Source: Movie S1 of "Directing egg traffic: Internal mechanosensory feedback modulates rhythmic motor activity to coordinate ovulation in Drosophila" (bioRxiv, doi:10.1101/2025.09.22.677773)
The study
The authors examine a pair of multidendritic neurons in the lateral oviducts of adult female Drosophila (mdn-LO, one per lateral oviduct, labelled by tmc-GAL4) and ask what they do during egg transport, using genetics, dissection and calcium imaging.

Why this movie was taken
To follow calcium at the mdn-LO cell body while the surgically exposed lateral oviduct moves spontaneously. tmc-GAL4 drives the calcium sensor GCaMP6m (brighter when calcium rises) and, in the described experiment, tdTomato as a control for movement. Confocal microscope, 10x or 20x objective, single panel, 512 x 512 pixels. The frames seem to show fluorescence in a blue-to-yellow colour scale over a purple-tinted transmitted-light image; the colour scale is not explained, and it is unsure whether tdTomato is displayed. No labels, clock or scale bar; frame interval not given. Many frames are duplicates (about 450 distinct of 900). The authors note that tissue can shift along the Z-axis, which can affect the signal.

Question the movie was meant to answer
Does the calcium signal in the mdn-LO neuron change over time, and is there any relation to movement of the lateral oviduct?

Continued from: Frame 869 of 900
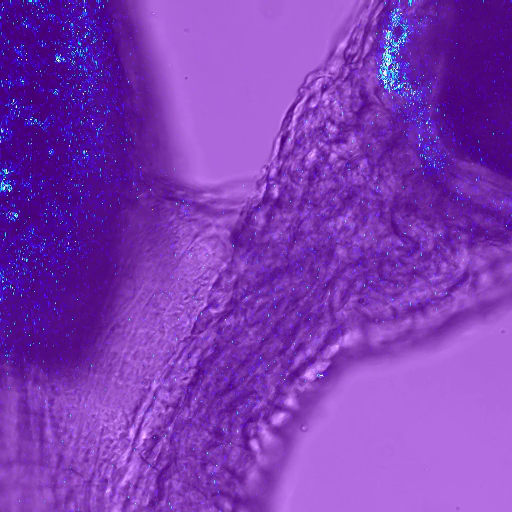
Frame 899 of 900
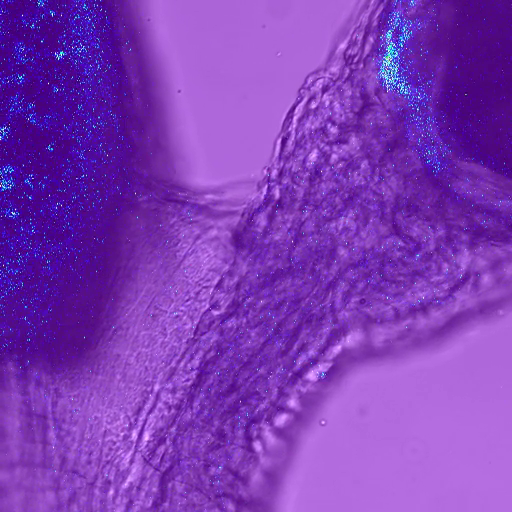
The mdn-LO neuron had one more calcium rise while the neighbouring duct's slow recovery nearly stopped. The outer branch's end brightened from about frame 873, peaked near 877 with the curved branch, and had faded by 889; the soma stayed out of focus. The strand beside the other ovary did not peak with it, and the spacing from the last rise is about 45 frames. The ovary withdraws slightly until about frame 884, then almost holds still, short of its earlier position. Tone left in its sheath could hold it there, as could passive settling.

Across the movie, mdn-LO calcium does vary, and it does so rhythmically: cell-wide GCaMP6m rises recur about every 50 frames. Several coincide with duct movements, and some movements add a step to the soma signal. However, rises also occur in a nearly still wall, and several begin before the movement. The evidence therefore supports a rhythm that movement may share, strengthen or help set, but does not show that visible deformation starts each rise. Contractions outside the view, tension without movement, and focus shifts during twitches remain open.

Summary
The mdn-LO neuron spreads branched processes over one lateral oviduct, where it could monitor strain, and its calcium rises and falls repeatedly. GCaMP6m brightened across soma, main process and branches near frames 13, 85, 141, 170, 209, 257, 305, 357 and 405, mostly 40–55 frames apart. Until frame 261 the ducts also twitched briefly and repeatedly, probably muscle contractions; from then to about 400 the wall was nearly still, yet two clear rises occurred.

From frame 403 the neighbouring duct was compressed as its ovary was driven toward the convergence, by the ovary's contracting sheath or an outside push, and the neuron tilted out of focus by 423. The duct partly recovered, was compressed again from about 785 to 821, then recovered slightly. The blurred neuron kept brightening in separate parts together, near 461, 519, 571, 623, 673, 729 and 785; after that only two parts could be read, with peaks near 835 and 877.

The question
Calcium changes clearly. Up to frame 764 the parts of the arbor rise and fall together, while the strand beside the ovary does not follow, so these are unlikely to be flicker or a change in detection.

The relation to movement is real but loose. Rises near 85, 141, 170, 209, 257, 405 and 785 coincide with duct movements. However, those at 141 and 209 began before the twitch, the movement at 261 came when calcium was already high, the twitch near 183 brought almost no rise, and those near 305, 357, 519, 571, 623 and 729 came in a nearly still wall. During strong twitches the soma jumped while the outer branch dimmed, so part of the movement-locked signal is focus; no separate tdTomato signal could be identified to correct for it. The movie supports rhythmic calcium that movement may share or strengthen. It does not show that visible deformation causes it, and contractions outside the view or tension without movement could still set the rhythm.

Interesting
1. The neuron's calcium keeps a steady rhythm, about 50 frames, through quiet and moving periods. It may be intrinsic, come from rhythmic synaptic or modulatory input, or follow muscle tension that does not move the wall. The rhythm is fairly certain, its source unknown. Test: ratiometric volumetric imaging with muscle contraction blocked, then with the nerve cut.

2. Some rises began two to four distinct images before the twitch. The neuron might help trigger contraction, or a shared drive might reach neuron first and muscle later. Moderately unsure, because strain too small to see could come first. Test: image calcium in neuron and muscle together at higher speed, and silence mechanosensitive channels in mdn-LO.

3. The neighbouring duct showed brief, reversible twitches, then slow compressions with incomplete recovery. Oviduct fibres run around the tube, with no longitudinal fibres seen, and ovary sheath contractions can propagate down the oviduct (PMC1526757), so the ovary may be pushing itself into the duct. The two time courses are fairly certain, their origin is not. Test: image calcium in duct and ovary muscle together, and repeat after detaching the ovary.

